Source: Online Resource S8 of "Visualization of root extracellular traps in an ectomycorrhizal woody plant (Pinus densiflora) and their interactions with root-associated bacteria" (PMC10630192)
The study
The authors image the cells and secretions released by the root cap of newly germinated Japanese red pine (together called root extracellular traps) and test how they interact with bacteria isolated from pine root tips.

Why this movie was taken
It appears to belong to the set on root mucilage and bacteria. For that set, a primary root tip was kept in a bacterial suspension (OD600 0.05) for 2 days in darkness at 25 ℃; the root-cap material was then detached, rinsed twice and stained with 3% crystal violet. This purple dye stains root-cap-derived cells, the mucilage layer and branched strands. Single bright-field view, no labels. The strain is not stated for this file: probably Paraburkholderia sp. PS O-NM9 or Bacillus sp. BC O-EM7. Frame interval, magnification and scale are not given.

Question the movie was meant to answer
Where are bacteria found relative to the root-cap cells and their secretions, and how do they move, if at all, in different parts of the field?

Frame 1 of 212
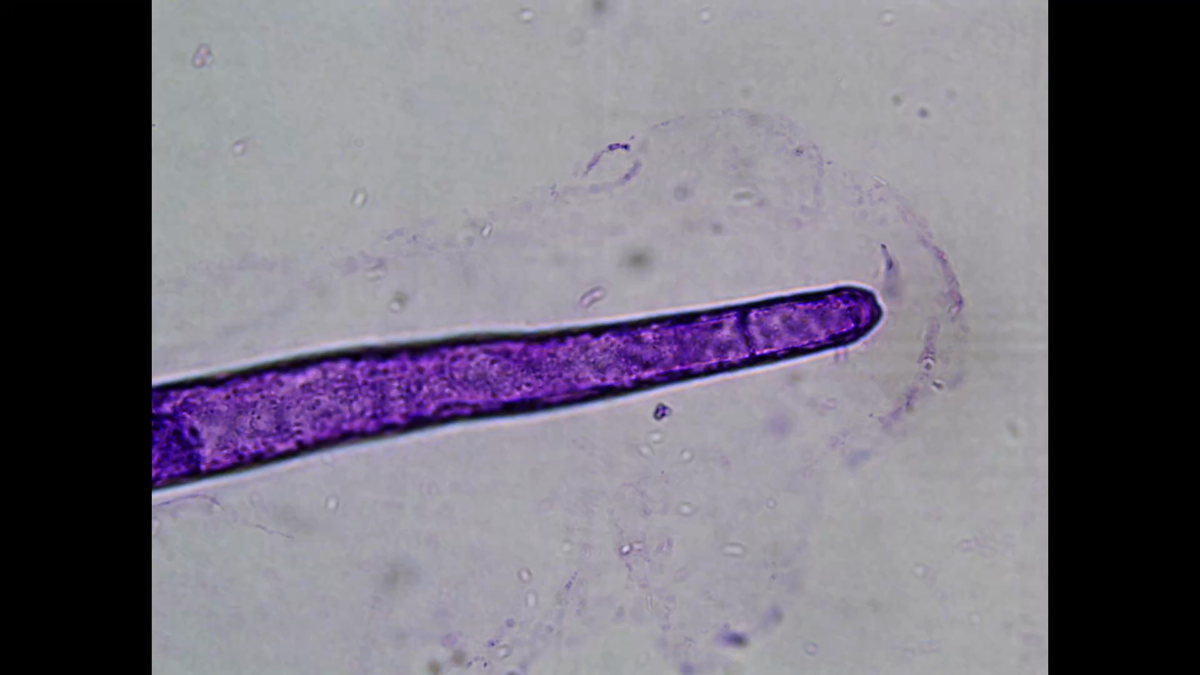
The pine root cap sheds its outer cells and surrounds them with secreted mucilage, a hydrated gel, probably rich in polysaccharide as in other plants. Together, these cells and secretions form the root extracellular trap. Here a detached strand of root-cap-derived cells has taken up crystal violet strongly along its walls and granular contents. Cross-walls near the rounded tip and at the far end suggest elongated cells still joined end to end, rather than fully separated border cells. Such heavy staining cannot tell us whether they are alive.

A faint, broken stained margin arches around the tip, well clear of the wall, and probably marks the outer edge of the mucilage. The gel between margin and cell is nearly colourless, so the dye may bind mainly denser material, or debris and bacteria, at the boundary.

Small rod-shaped bodies, probably the added bacteria, lie outside this margin, along it and in the apparently gel-filled space, with no dense coat visible on the cell wall. In other root systems, such secretions can hold bacteria away from the root or immobilise them. The movie can test whether rods move differently in the fluid, at the margin and within the gel, separating swimming from Brownian jitter, drift and trapping; one frame cannot.

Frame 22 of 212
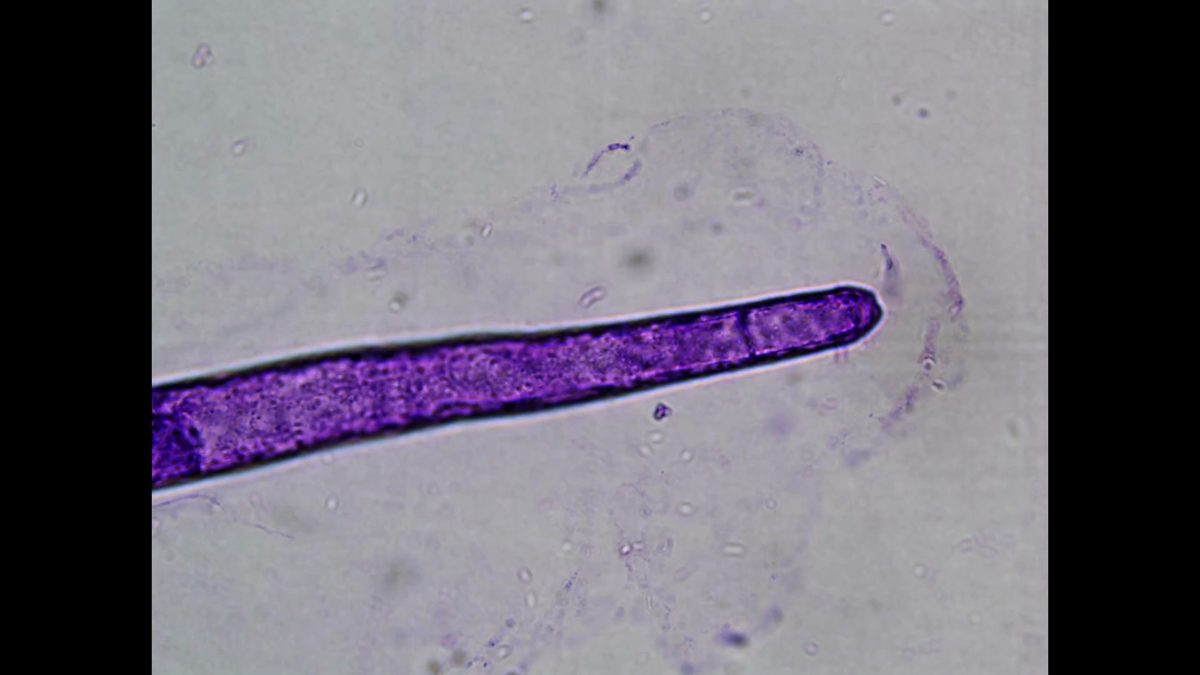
The root-cap cells, mucilage and rods show no change, but this stretch cannot tell us why: the picture is practically one held image from frame 1 to 19 and barely renewed by 22. The rod beside the strand's upper wall, those along the margin near the tip and those well outside it keep the same position and orientation, yet that is what any system would show here.

The stillness is therefore not evidence of trapping. Loose bacteria of this size in water should at least jitter and turn by Brownian motion, so the test needs frames in which the image really renews. If the rods then stay still, mucilage could be holding the inner ones, while the outer ones would need fainter gel beyond the margin or attachment to the glass. Crystal violet, toxic to many bacteria, could stop swimming but would not abolish Brownian motion.

For the same reason, the fixed granules inside the root-cap cells do not yet show whether cytoplasmic streaming has stopped.

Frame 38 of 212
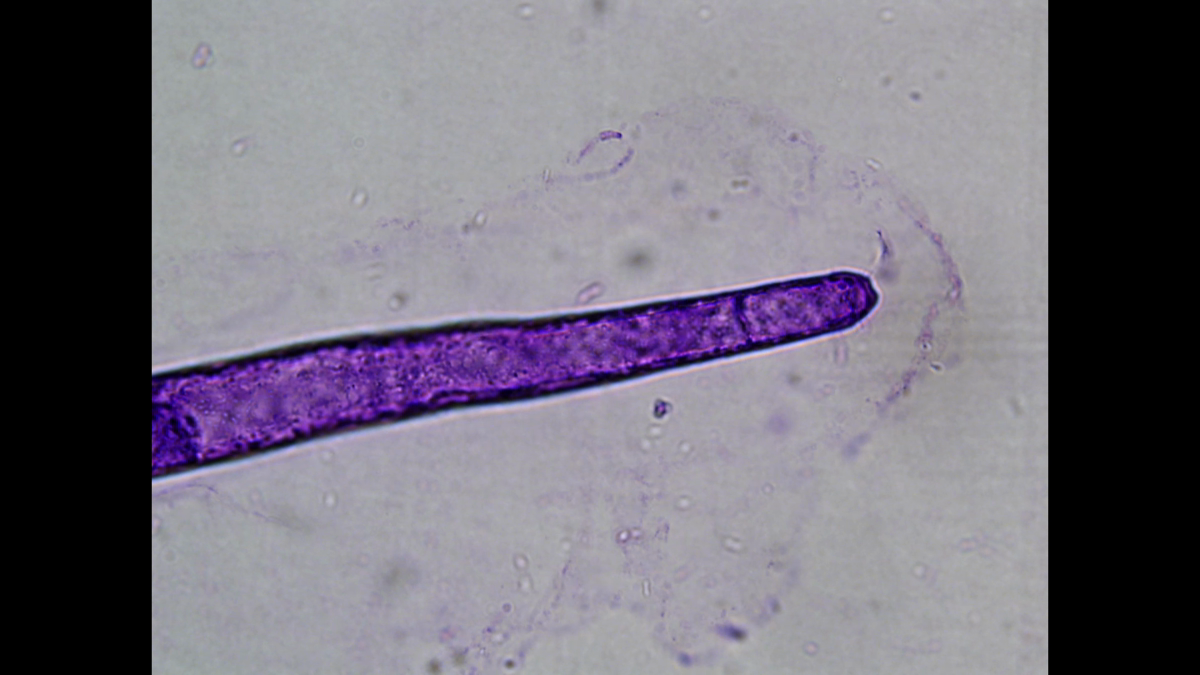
The root-cap strand and its mucilage margin move as a linked unit. After a still stretch, both shift abruptly the same way, sideways to the strand's length, and the margin's arch and small loop keep their general shape. This fits a soft gel carrying its cells, probably pushed by fluid or coverslip pressure rather than moved by bacteria. The strand's granules change appearance mainly because focus shifts.

The small bodies respond unevenly. Some along the margin and in the gel travel with it, as expected if mucilage holds them. Several outside the arch stay exactly put, so they may be stuck to glass, or be dirt in the optics; they also show that the field itself did not move. The rod-like body above the strand moves about a third as far as the strand, narrowing the gap, so it is not fixed to the cell and may lie at another depth. A rod below the strand tilts by about 20 degrees with little travel. None clearly swims.

Just before the jump, from frame 25 to 35, the image does renew, and still no rod visibly jitters or turns on either side of the margin. That makes restraint by gel, glass or both more likely, though the interval is short.

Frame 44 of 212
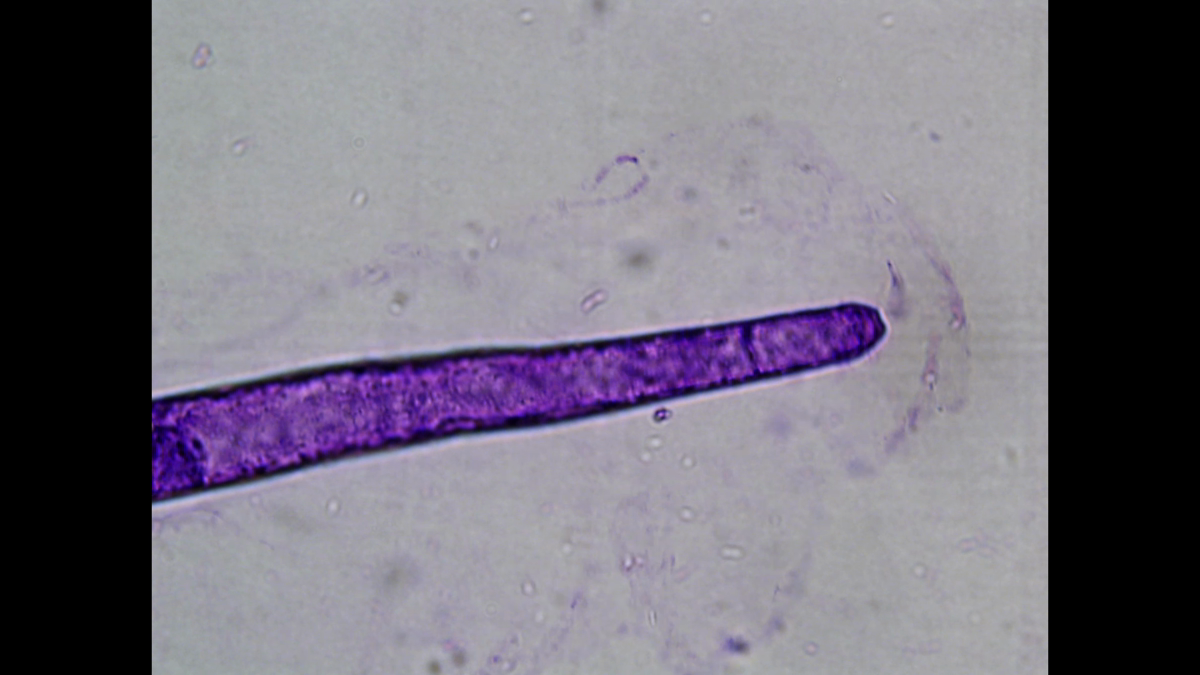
The root-cap strand and its mucilage margin now travel back the other way, in small steps and then one larger shift that carries them past their starting place by about as much as the first push had moved them. Gel recoiling as pressure eases should not overshoot so far, so fluid moving to and fro is the better explanation. Granules move with the strand rather than streaming, so this is passive transport.

The mucilage deforms as it goes: the margin keeps its arch, but the loop moves about twice as far along the strand's axis as the tip does, and the stained line ahead of the tip becomes more diffuse, through folding or defocus. A soft, loosely coupled gel would behave this way.

Several small bodies between arch and strand, and a rod at the margin, move with this gel, as expected for embedded bacteria. One dark body beyond the arch moves even farther, suggesting mobile fluid there. The rod above the strand moves only about a third as far as the wall retreating from it, so it probably sits in another layer or near the glass. No rod shows independent swimming.

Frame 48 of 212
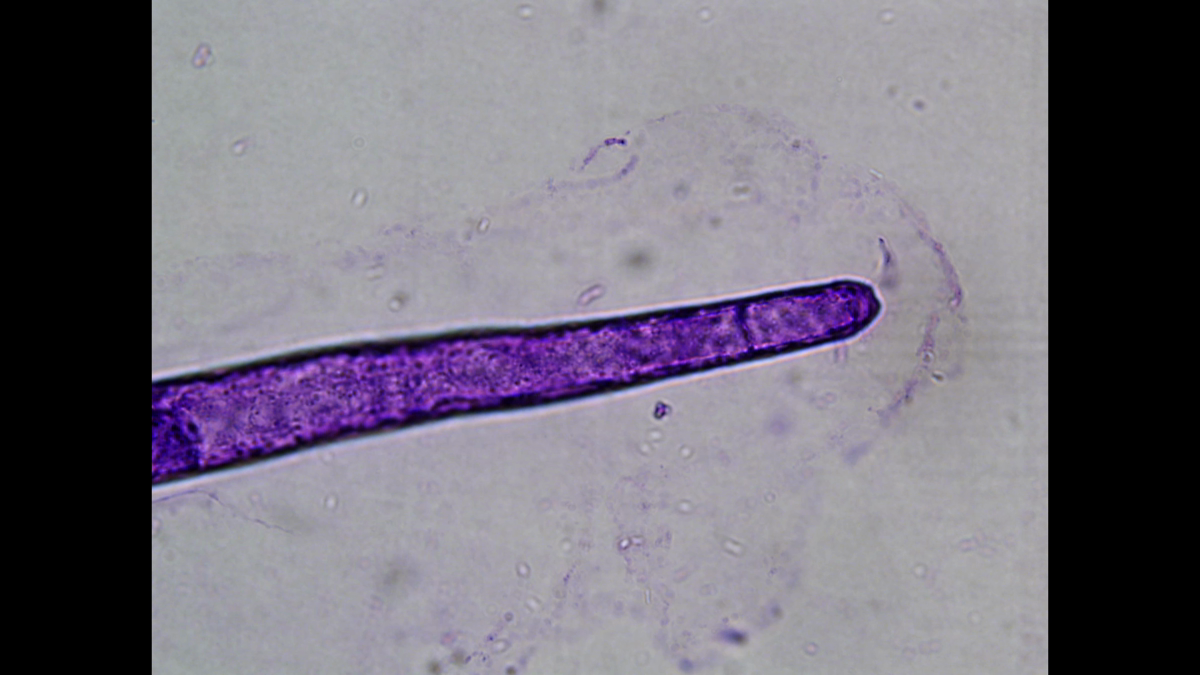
The root-cap strand and its mucilage reverse again, moving sideways in the direction of the first push, in a larger step and then a smaller one that carries them a little beyond their starting place. The wall closes on the rod above it, which follows only partly. A single elastic recoil would not swing past the starting place in both directions, so repeated fluid displacement is more likely, perhaps from pressure on the coverslip.

The rods again sort by attachment. A rod beside the arch's flank and several bodies between arch and strand travel with the gel, as if embedded. Another rod, apparently on the margin farther from the tip, nearly stays put as stained material slides off it, so some apparent contact with mucilage is only overlap in depth. A dark body beyond the arch again moves farther than the gel, consistent with freer fluid outside. None swims independently.

Sharper focus shows the margin as a beaded, discontinuous film, and a fine thread below the strand's far end, possibly a mucilage strand.

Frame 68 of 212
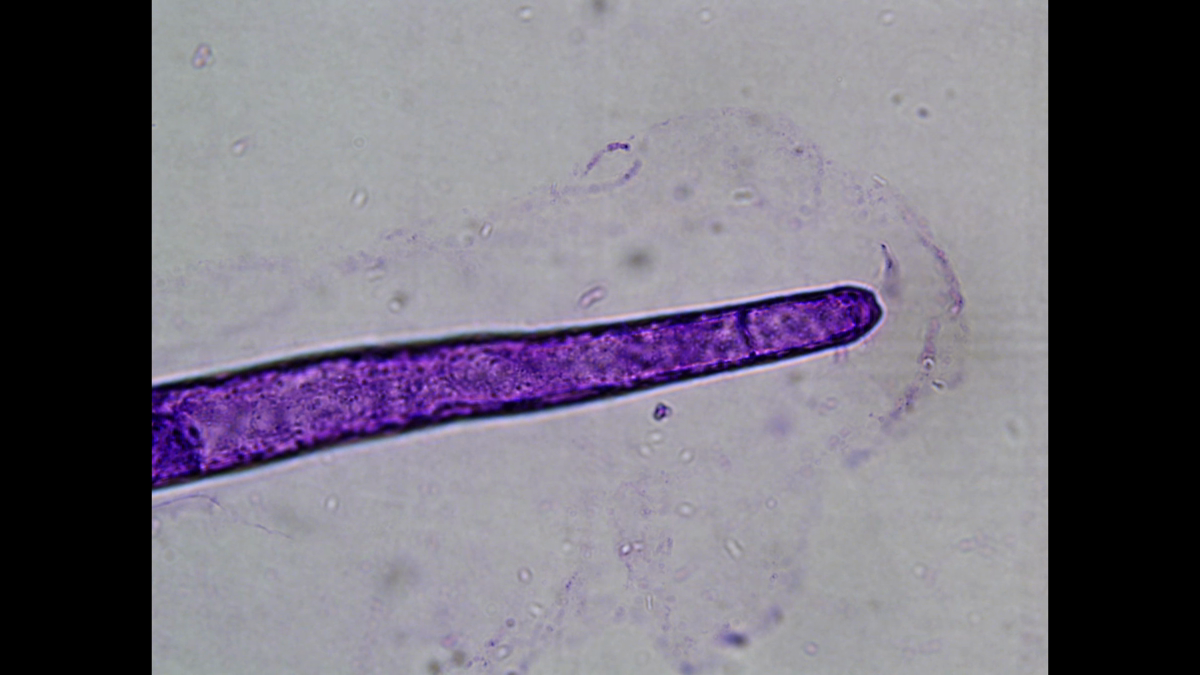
The root-cap strand and its mucilage swing back again, with the wall drawing away from the rod above it. The shift comes early: a small step, a partial return, a larger step, then a slight relaxation before the strand nearly settles almost where it began. This dwindling to-and-fro fits viscoelastic mucilage adjusting after fluid displacement, although waning pressure on the coverslip would look similar.

The margin ahead of the tip keeps pace with the strand, while the loop moves a little less sideways and more along the strand's axis, so the gel probably shears instead of carrying everything rigidly. Bodies between arch and strand follow it, as does the rod beside the arch's flank. The rod farther back on the margin hardly moves while stained material passes it, so the two differ in attachment or depth. The rod above the strand and several far outside the arch also hardly move, while the dark body beyond the arch again travels with the disturbance.

A rod below the strand turns from shallow to steep, by about 30 degrees, almost in place as the swing dies down, then nearly stops. That fits a loosely tethered body turned by residual flow, though one turn cannot exclude Brownian motion. None swims independently, so bacterial displacement still looks passive.

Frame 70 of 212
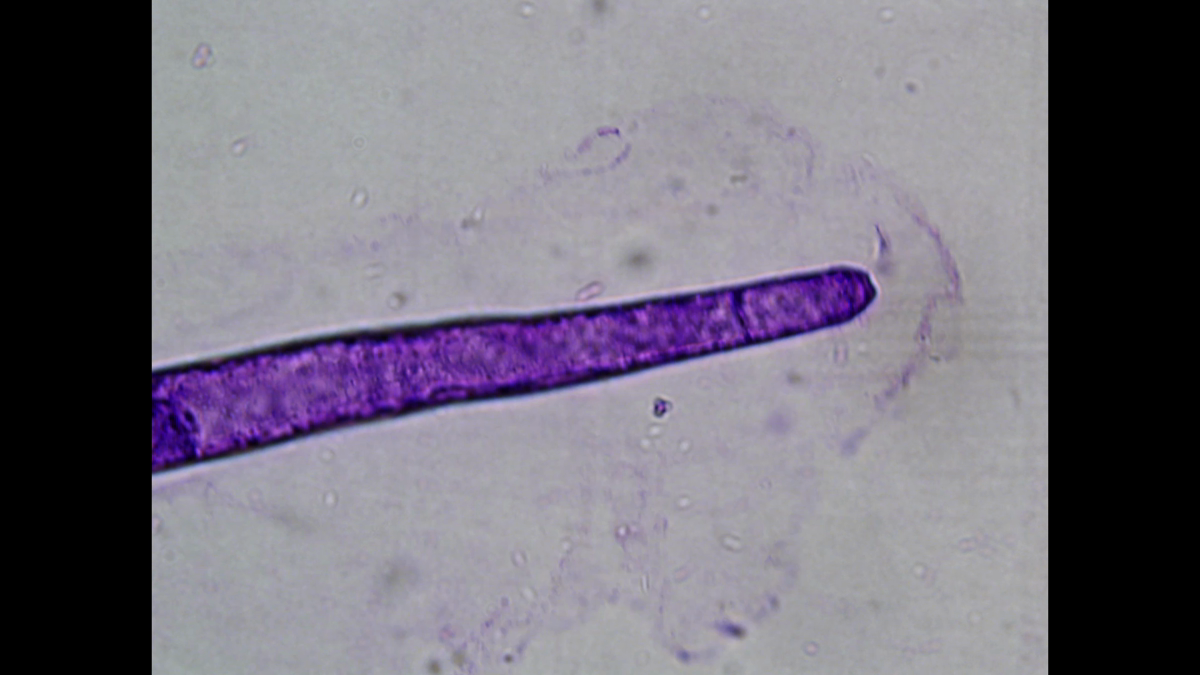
The root-cap strand and its mucilage are pushed sideways again, abruptly, after the strand had almost settled, so some outside force, probably fluid moving under the coverslip, has been renewed. Elastic relaxation of the mucilage alone would not restart the motion, so the dwindling I described earlier was only a pause.

The surrounding mucilage deforms unevenly. The spur beside the tip keeps pace with the strand and the film ahead of the tip goes slightly farther, while the loop moves about three-quarters as far sideways but more along the strand's axis, and the lower stained patches move only about half as far, as expected of a soft gel that shears or is partly anchored.

A rod inside the arch travels with the nearby gel, supporting loose entrapment. The dark body beyond the arch moves slightly farther, while two distant bodies stay put. The rod above the strand shifts only about a third as far as the wall closing on it, so it may not be firmly stuck to glass. These same-direction displacements show no sign of bacterial swimming.

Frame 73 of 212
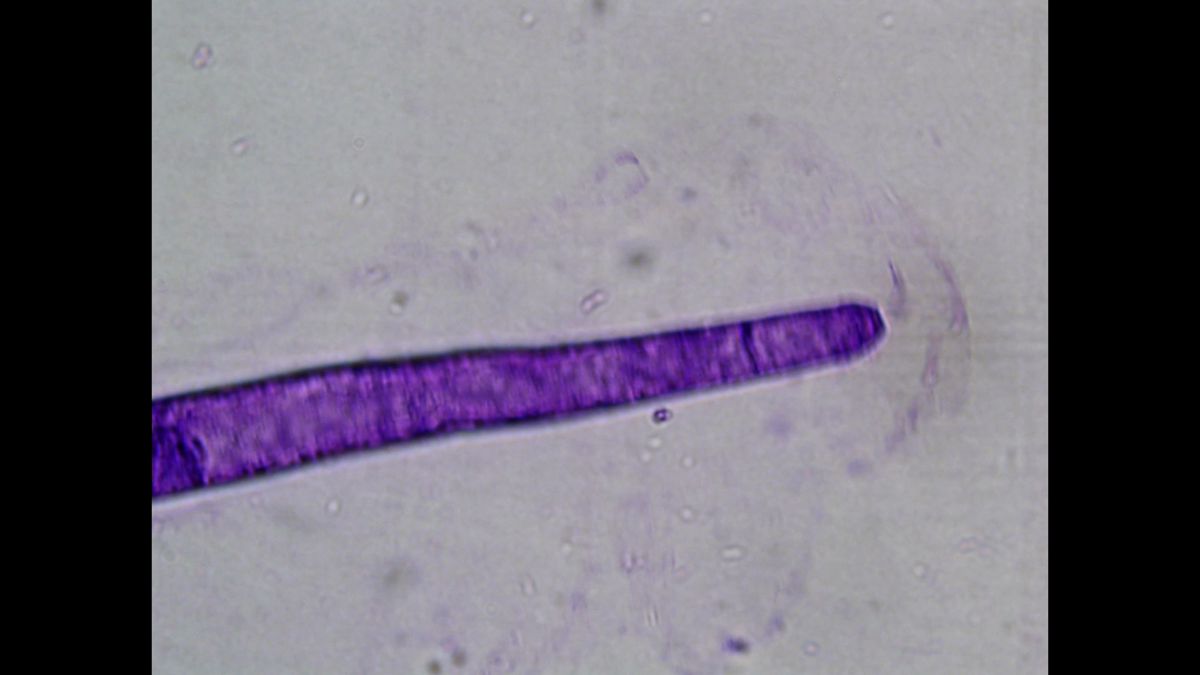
The root-cap strand and its mucilage reverse again, the strand drawing away from the rod above it. They creep slightly, then shift sharply. This renewed swing still fits external fluid displacement. The loop slides about twice as far along the strand's axis as the tip, so the mucilage is shearing again; the smeared margin and granules reflect motion or defocus.

The small bodies now seem to fall into graded classes. Stained material in the gel moves nearly as far as the strand, and the dark body beyond the arch goes well past it. The rod above the strand, several rods below it and a dark body there shift only slightly in the same direction, while distant bodies stay put. Flow between two glass surfaces would be slowest near the glass, so the slow rods probably lie there or are loosely tethered, and the strand closes on the dark body without pushing it. That makes depth an alternative to trapping for differences in mobility. No rod swims independently.

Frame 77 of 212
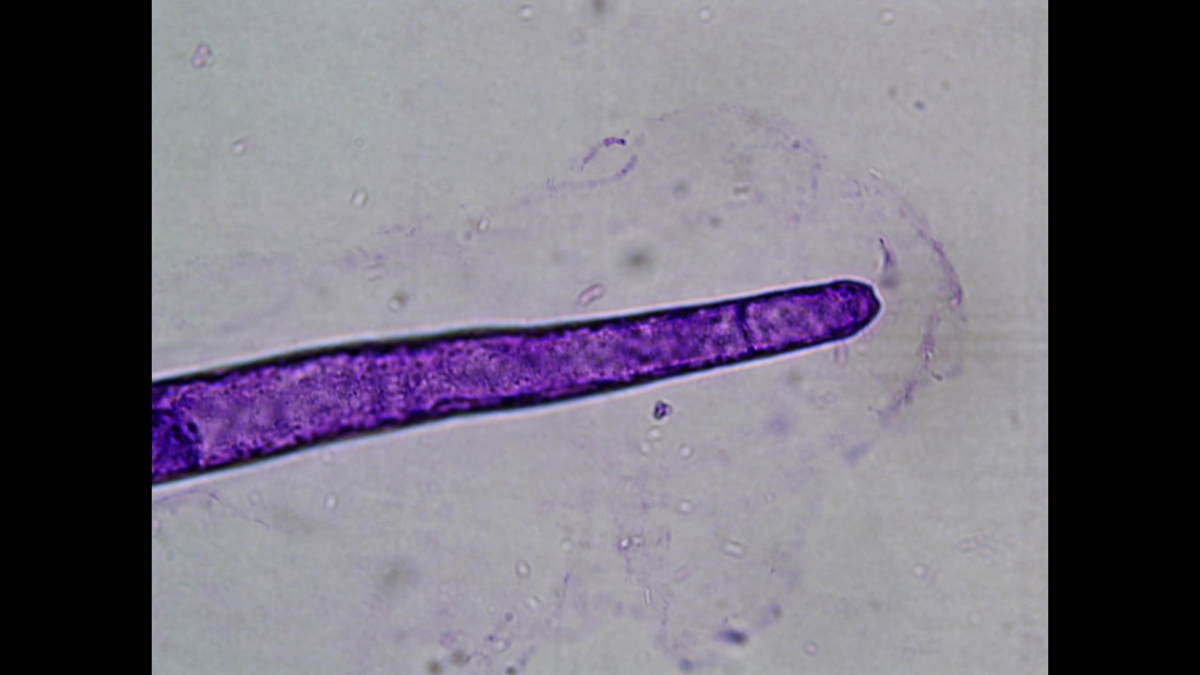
The root-cap strand and its mucilage swing back the other way, in a larger step and then a smaller one, so external fluid displacement still fits best. The spur beside the tip and the facing margin keep pace with the strand, while the loop slides farther along its axis, again indicating a shearing gel.

The bodies keep the same ranking after this reversal: the dark body beyond the arch goes farthest, while the rod above the strand, the dark body below it and the rods farther below shift only slightly. Such reversible grading suits passive transport at different depths or tether strengths, not swimming.

A small paired body below the tip comes into view as the wall withdraws and then stays nearly in place. It probably lay above or beneath the strand, so overlap with the wall does not show attachment.

Sharper focus resolves the beaded margin and dense granules across the strand, but cannot tell whether the granules lie inside the cells or on their surface.

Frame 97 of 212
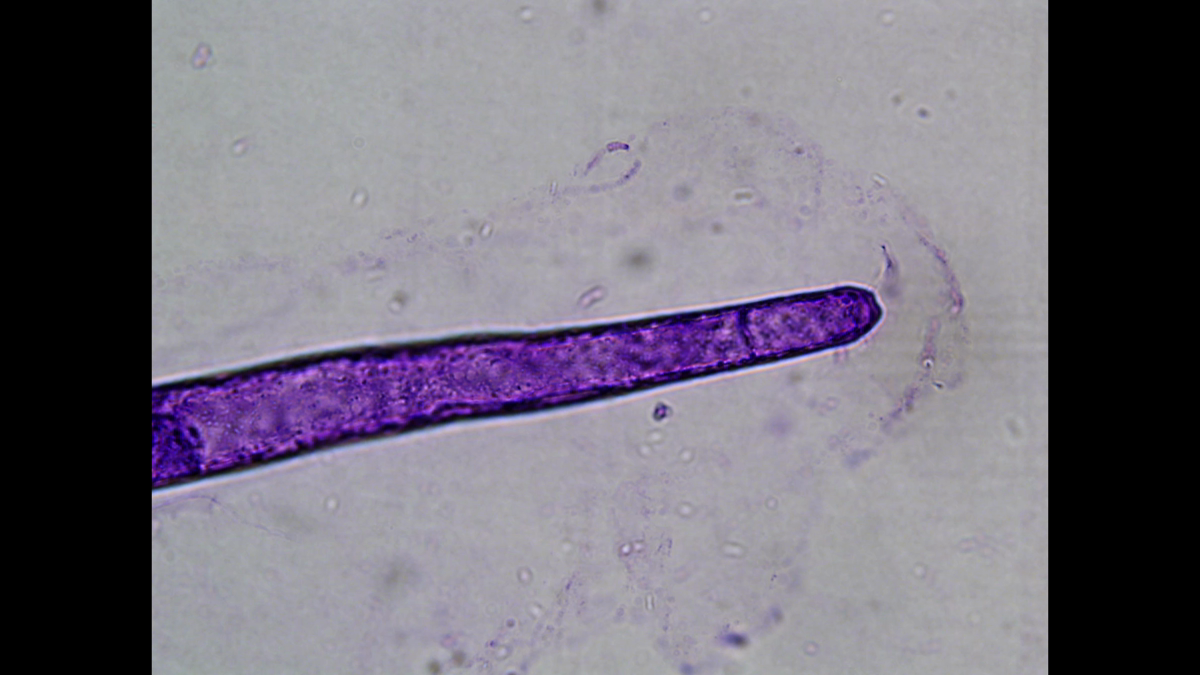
The root-cap strand and its mucilage first swing sharply back, away from the rod above, then return forward past their starting place, swing back once more and settle after one small rebound. Each excursion is smaller than the one before. Fluid rocking back and forth and then dying down would do this, with the viscoelastic gel probably damping the motion; a similar lull ended in another push, so this need not be true rest.

The loop, the spur beside the tip, a body between arch and strand, and rods along the margin have moved almost as far as the strand, so the gel still carries embedded or loosely held bodies. The dark bodies beyond the arch go slightly farther, while the rod above the strand and most rods below barely shift, keeping the earlier ranking.

Once the strand settles, no rod visibly swims or wanders although the image keeps renewing. Trapping or surface attachment would explain this; the unknown frame interval leaves the length of the test uncertain.

